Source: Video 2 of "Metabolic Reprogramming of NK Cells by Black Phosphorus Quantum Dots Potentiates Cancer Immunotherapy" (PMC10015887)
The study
The authors coat black phosphorus quantum dots with human serum albumin (BPQDs@HSA), treat human NK cells expanded from blood with these nanoparticles, and test how the treatment affects NK cell behaviour towards HepG-2 liver cancer cells.

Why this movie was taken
It is part of the tests on HepG-2 tumor spheroids, grown in low-attachment plates to diameters of up to about 400 µm as a model of solid tumors. NK cells are labelled with CellTracker Red CMTPX (red); HepG-2 spheroid cells are blue (dye not named). The NK cells here were most likely pretreated with BPQDs@HSA (5 µg/mL, 6 h) before being added; the file itself does not state this. Single panel, filmed on a Cytation 5 imaging reader. The printed clock (h:min:s) runs from 1:00:01 to 11:30:01, which over 64 frames is about 10 min per frame; the clock's zero point is not stated. Scale bar 200 µm.

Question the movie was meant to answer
Where are the NK cells relative to the spheroid over time, and does the spheroid itself change?

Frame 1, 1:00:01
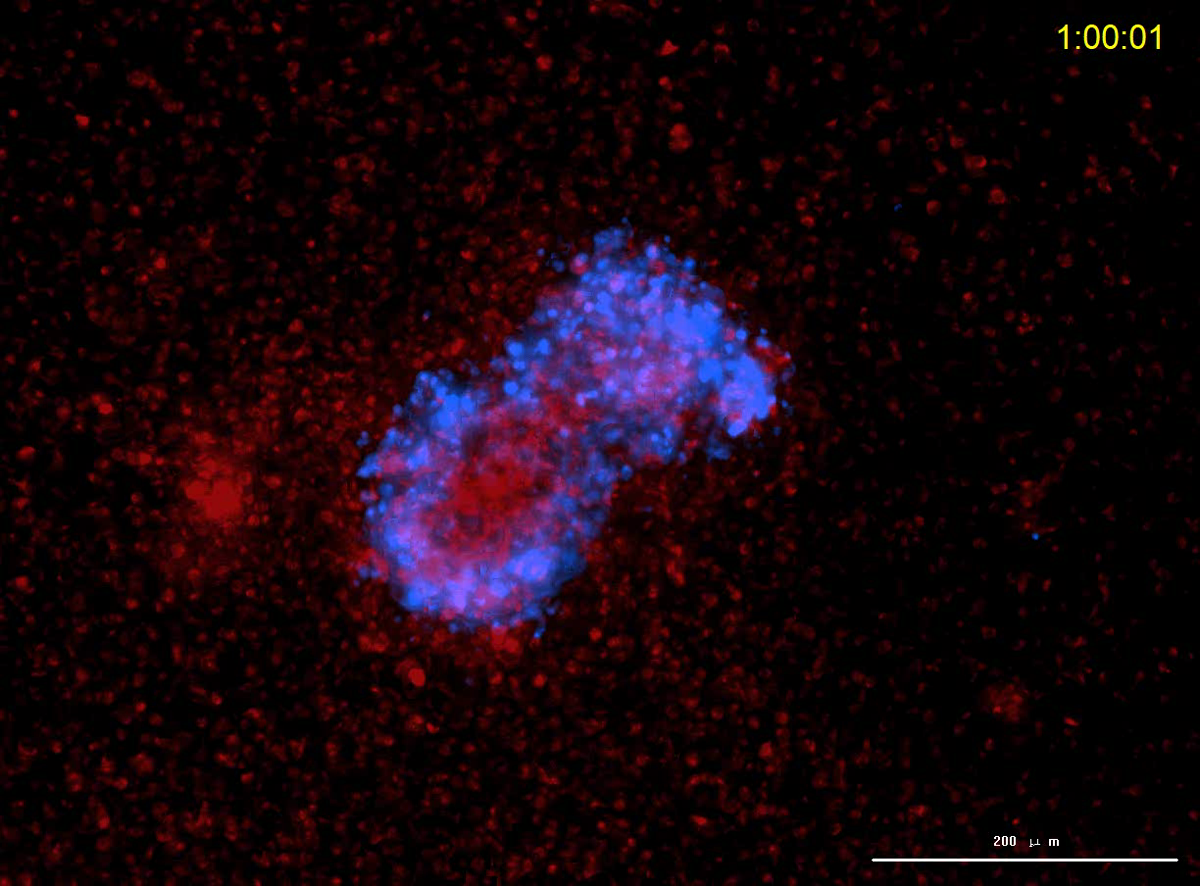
This is a co-culture of killer and target. Human NK cells crawl as single cells, adhere to HepG-2 cells through integrins such as LFA-1, and weigh activating against inhibitory receptor signals. If activation wins, they release perforin and granzymes at the contact, and the target usually dies over tens of minutes to hours. In a spheroid, tightly joined tumour cells leave few paths inward, so NK cells must gather, attach and then penetrate. The experiment probes whether NK cells, probably pretreated with BPQDs@HSA, do this and whether the tumour holds together.

At 1 h, the HepG-2 cells still form one cohesive, two-lobed mass roughly 320 µm long, with a knobbly edge of rounded cells and almost no tumour cells shed around it. CellTracker-labelled NK cells are scattered throughout the surroundings, some in loose clusters, and many already overlie or touch the tumour. Their signal is strongest over the middle of one lobe, where HepG-2 label is weak. That could mean early entry, but NK cells settled above or below the spheroid would look the same in this apparently widefield view. The weak tumour label there may reflect poor dye penetration or a hollow or dying core, so it is not yet evidence of killing.

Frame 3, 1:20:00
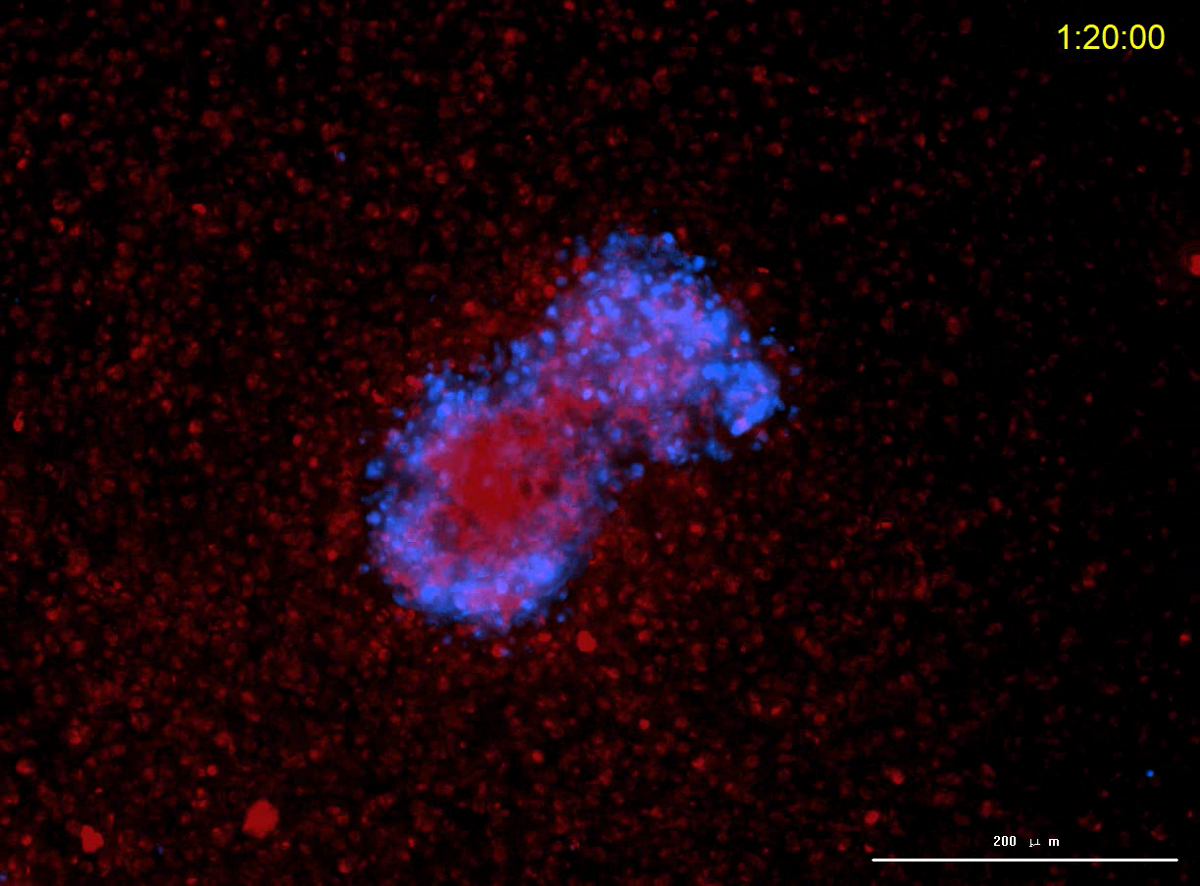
NK cells appear to be accumulating at the tumour. Over 20 min the CellTracker signal over the middle of the larger lobe strengthens step by step into a patch nearly 100 µm wide and extends toward the neck between the lobes. NK cells typically crawl a few µm per minute, so cells already on the lobe could converge this quickly, probably held by integrin adhesion. Deep entry through tightly joined tumour cells would usually be slower. The patch is too blurred and too near the display limit to resolve or count cells, so a clump settling above or below the lobe, or a focus shift, remains possible.

The loose NK cluster beside this lobe was gone within 10 min, and no trail leads to the tumour. It probably floated off or out of focus, so it was not a stable gathering site.

The HepG-2 mass keeps its two-lobed outline and sheds almost no cells, so NK contact has not yet cost it cohesion. Its label falls by about 10% overall, but the already weak label beneath the NK patch does not fall. Nothing here marks killing under the densest NK signal; dye fading could explain the small overall loss.

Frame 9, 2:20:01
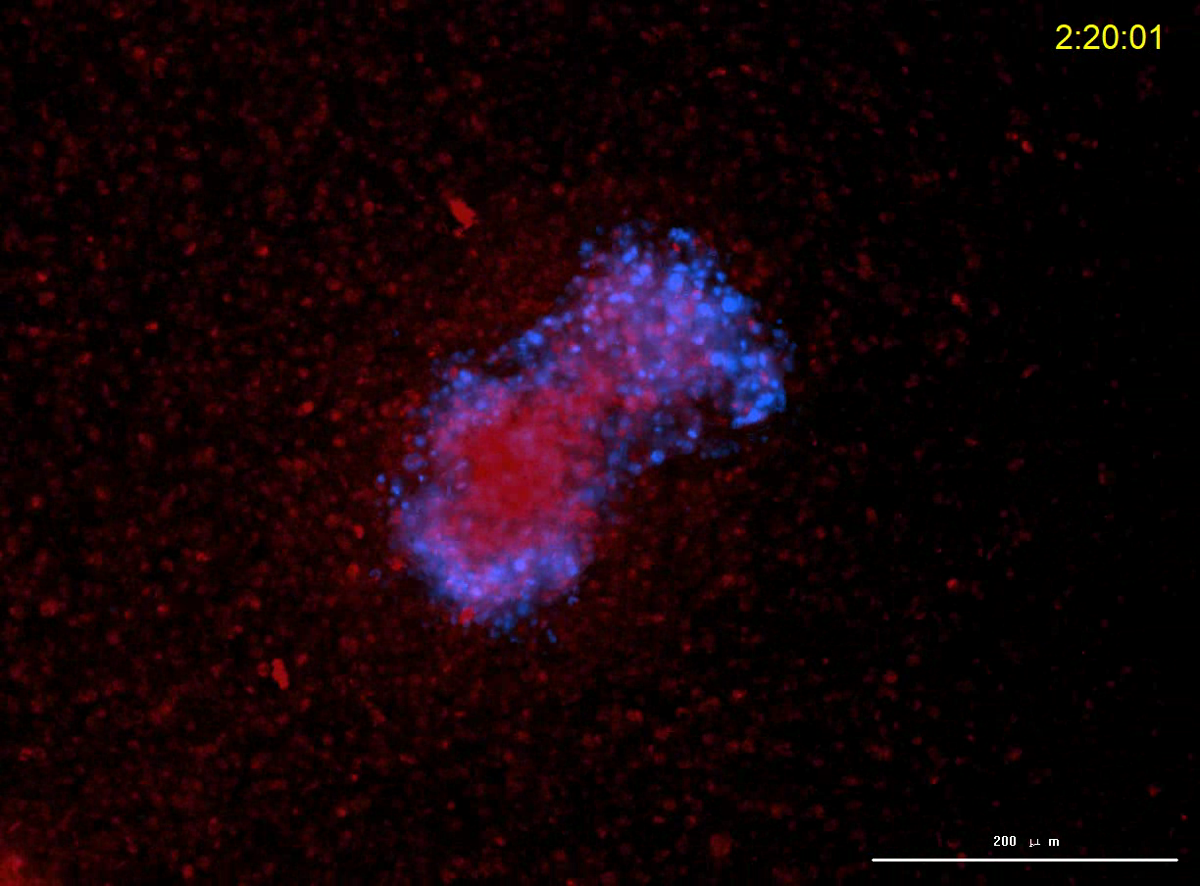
NK cells are probably holding on to the tumour and spreading across it. Over this hour the CellTracker signal stays strong over the middle of the larger lobe, strengthens and becomes more continuous through the neck, and mixes further into the HepG-2 rim. Staying in place this long makes a passing clump unlikely and favours adherent cells. Several NK aggregates elsewhere appear in only one or a few frames, as suspended clumps would, but from about 2:10 a compact body also sits at the larger lobe's outer end. Slow crawling over the surface or between outer tumour cells fits the gradual spread, but depth is still unresolved.

The free NK cells look dimmer and sparser both close to the tumour and far from it, with no streams toward it. Bleaching, settling or defocus explains this at least as well as recruitment.

HepG-2 label falls by about a fifth overall, most clearly through the neck and along the outer flank of the larger lobe. In that lobe's weakly labelled middle it rises slightly instead, so uniform dye fading cannot be the whole story. The mass may be drawing together or tumour cells may be shifting inward, with early injury at the rim; a focus shift could add to it. Few cells are shed, so cohesion holds.

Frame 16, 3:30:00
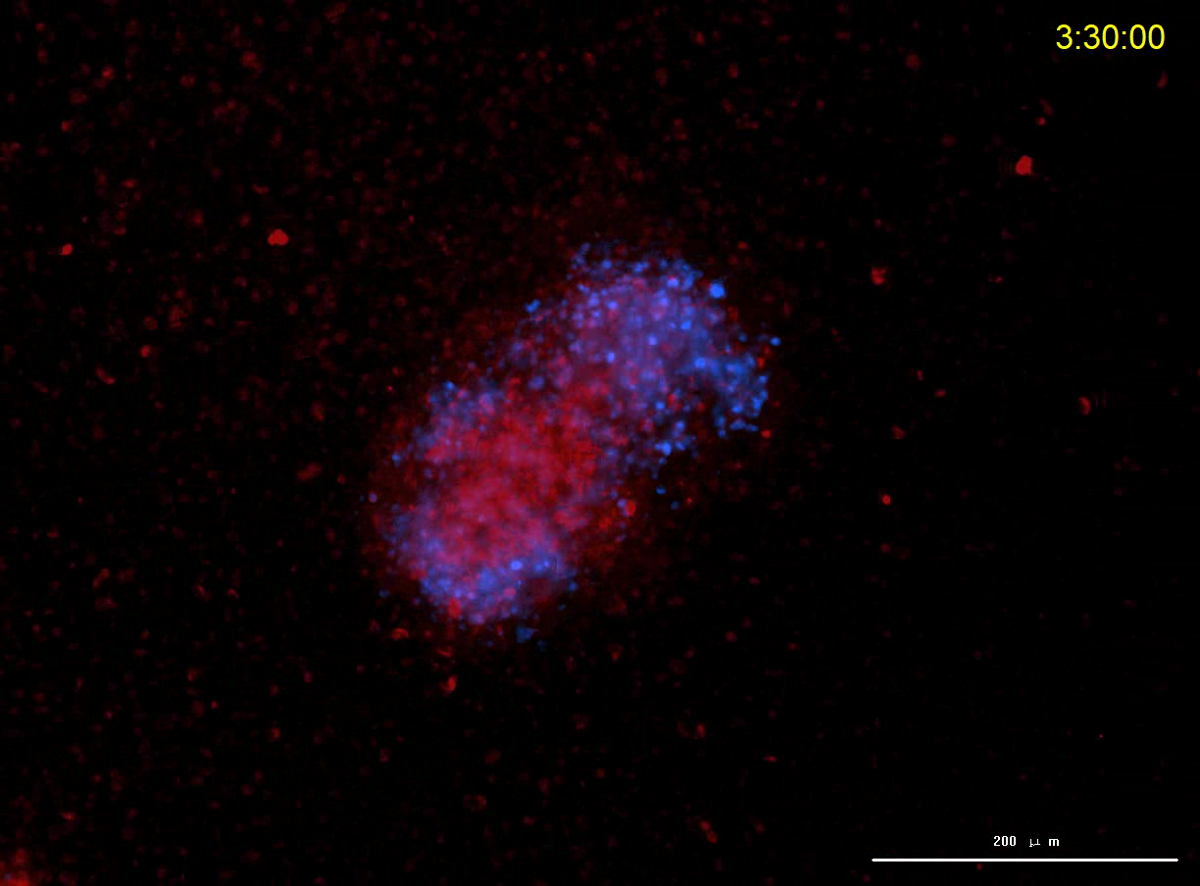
NK cells now seem to be spreading across the larger lobe and neck instead of staying concentrated over its centre. Between about 2:40 and 3:00 the compact CellTracker patch gives way to a broader, grainier field, which then persists. It reaches beyond the HepG-2 rim and into the concave side of the neck. Crawling from contact to contact, or between loosened outer tumour cells, would fit this; a change of focus could add to it, and depth remains unproven. The compact body at the outer end keeps its place, and from about 3:10 another lies just beyond that end; these are probably tight NK groups, the outer one perhaps stuck to the dish.

The free NK cells thin out further and also dim, near the tumour and far from it alike. The signal on the smaller lobe falls too, by about a fifth, while the larger lobe's stays so bright that the display would hide a loss. Dye fading or defocus therefore explains much of the thinning, and continued gathering is not shown.

The HepG-2 rim is becoming patchier, especially along the neck and at the outer end of the smaller lobe, where labelled cells look more separate. Total label has dropped by nearly a third since 2:20. The tumour margin may be loosening, probably through early injury or weakened cell junctions. Fading dye is an alternative, and there is no death marker to decide. The mass remains one piece, with few cells shed.

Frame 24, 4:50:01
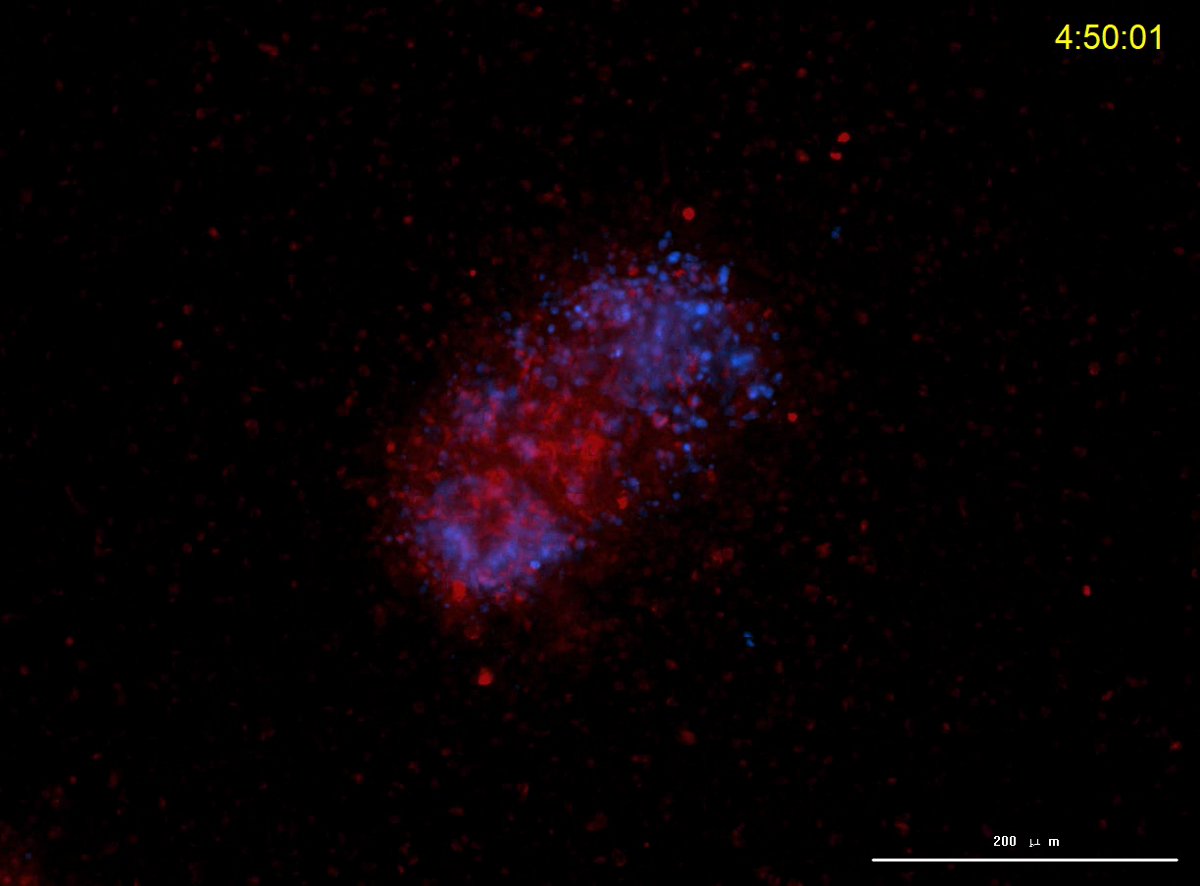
The tumour is losing continuity where NK signal is densest. From 3:30 to 4:50 HepG-2 label through the neck falls by more than half, against about a third over the smaller lobe. The outer end of the larger lobe is already a distinct clump by about 4:30. By 4:50 it is a compact, ring-like body about 105 µm across, bordered by a narrow dark line and a zone of mostly CellTracker signal. The label between it and the rest declines steadily, so this looks like tumour cells being lost or losing dye in the intervening zone. The sharp line of the last frame could be a small fold or focus change.

HepG-2 label also draws back about 20 µm from the outer end, while the NK-labelled margin stays put and is left as a thin shell outside it. Injury from both the surface and the neck would fit. NK-mediated damage, probably by perforin and granzymes, could weaken tumour-cell junctions here, but no death marker shows it. The smaller lobe is also breaking into more separate labelled cells, and a couple of tumour fragments lie clear of the mass.

A compact NK cluster has appeared beside the neck since about 4:20, and the one at the outer end holds. The broader NK signal dims by about a quarter on the tumour, as do the free cells around it, so bleaching or defocus is more likely than NK departure.

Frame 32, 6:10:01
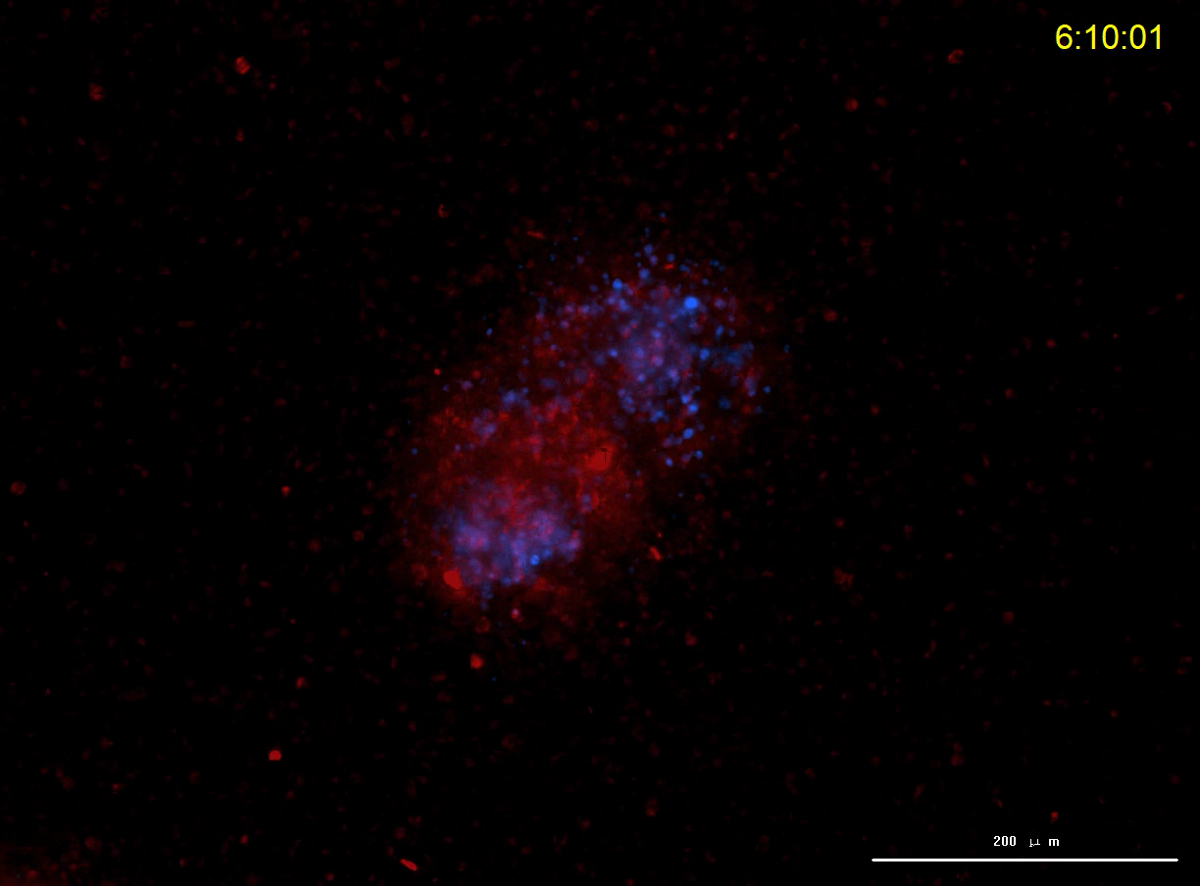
The tumour is probably losing living HepG-2 cells, with NK cells lodged between and around its two remaining tumour-rich regions. HepG-2 label retreats gradually: the outer clump of the larger lobe shrinks from about 105 to 90 µm across, drawing back a further 10 µm from the outer end, and the smaller lobe thins into a faint core surrounded by separate bright specks. Loss therefore comes from the outer edge as well as the zone between the remnants. Dying cells with leaky membranes could lose dye while shrunken cells or apoptotic fragments keep it. The specks stay crisp, which argues against uniform bleaching or worsening focus as the sole cause. Few tumour cells appear outside, so the lost label is not explained by visible shedding.

The ring-like look and the sharp dark line of 4:50 fade within 10 to 30 min, but the label-poor gap remains and keeps emptying. The separation is thus lasting, and slow loss of labelled cells explains it better than a sudden tear.

CellTracker signal dominates the gap. Compact bright NK clusters beside the neck, at the outer end and just beyond it hold their places throughout, and a second body forms beside the neck one by about 5:40. Adhesion to tumour cells or to one another fits this, while free clumps come and go.

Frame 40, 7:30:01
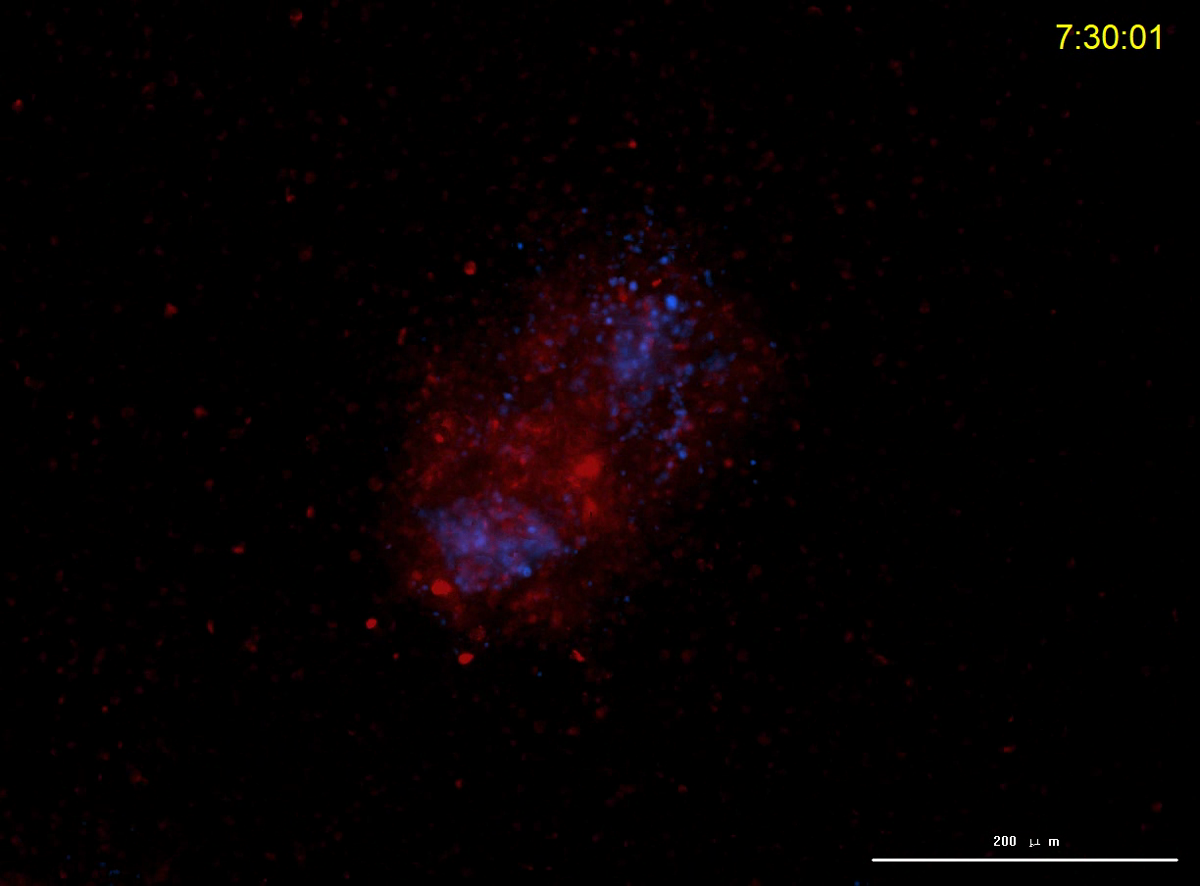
The tumour is probably still losing HepG-2 cells, and unevenly. The smaller lobe keeps wasting, with its faint core narrowing from roughly 80 to 60 µm and many surrounding specks fading or dropping out, as do the last labelled cells along the far side of the neck. Most of this is gradual, though frame-to-frame focus changes could exaggerate single steps. If those specks were dying cells or apoptotic fragments, they may now be leaking dye, breaking up or being dispersed.

The outer clump of the larger lobe, by contrast, stays about 90 µm across, so its earlier shrinkage has nearly stalled. Its cells may still be tightly joined and shielded, or nearby NK cells may have spent their granules; neither can be seen here.

NK cells still fill the space between these remnants, and the compact NK clusters keep their places: the pair beside the neck, one at the outer end and one just beyond it. Their grainy signal also surrounds the remnants, so the overall footprint barely shrinks. That fits NK cells and unlabelled tumour debris occupying the mass, but depth and death remain unproven.

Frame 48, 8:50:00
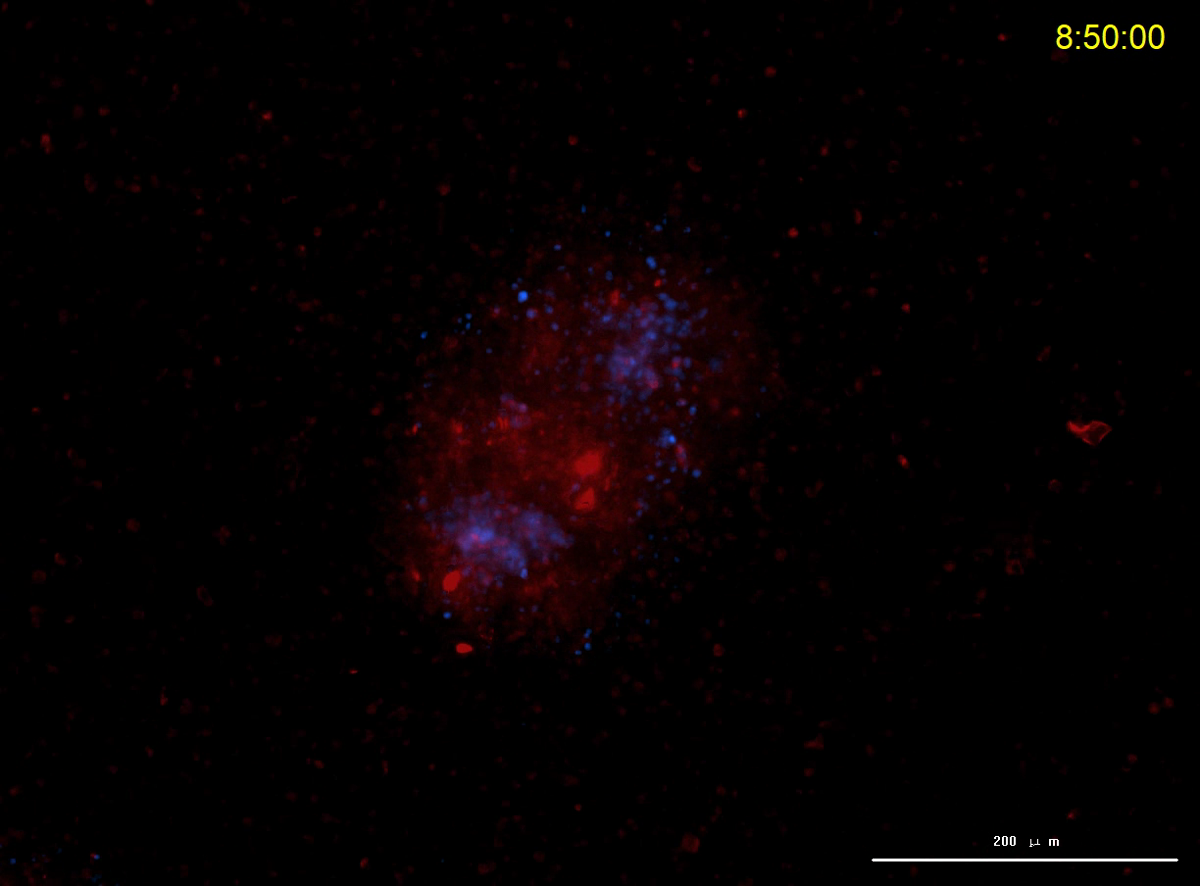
Both tumour remnants lose more label, so the shielding I suggested at 7:30 was at best temporary. The outer remnant of the larger lobe narrows only slightly, from about 90 to 80 µm, but its labelled area falls by about a quarter to a third, most clearly between 7:50 and 8:10. Its straight edge frays, and the patchiness it already had deepens. Continued loss of tumour cells, with dye leaking from dying ones, would fit; a small focus shift could exaggerate it.

The smaller lobe's faint core also loses about a third of its area by 8:10, then holds steady to 8:50. The chain of specks along the neck stands out near 8:00 and thins late on. That fits loose tumour cells or apoptotic fragments moving or losing dye.

The paired compact CellTracker bodies beside the neck, the one at the outer end and the one just beyond it all stay put. At about 10 to 20 µm, they are probably single NK cells or tight groups of a few, perhaps held on tumour cells, debris or the dish. Their stability shows retention, not active killing; the free NK cells remain sparse and show no new inflow.

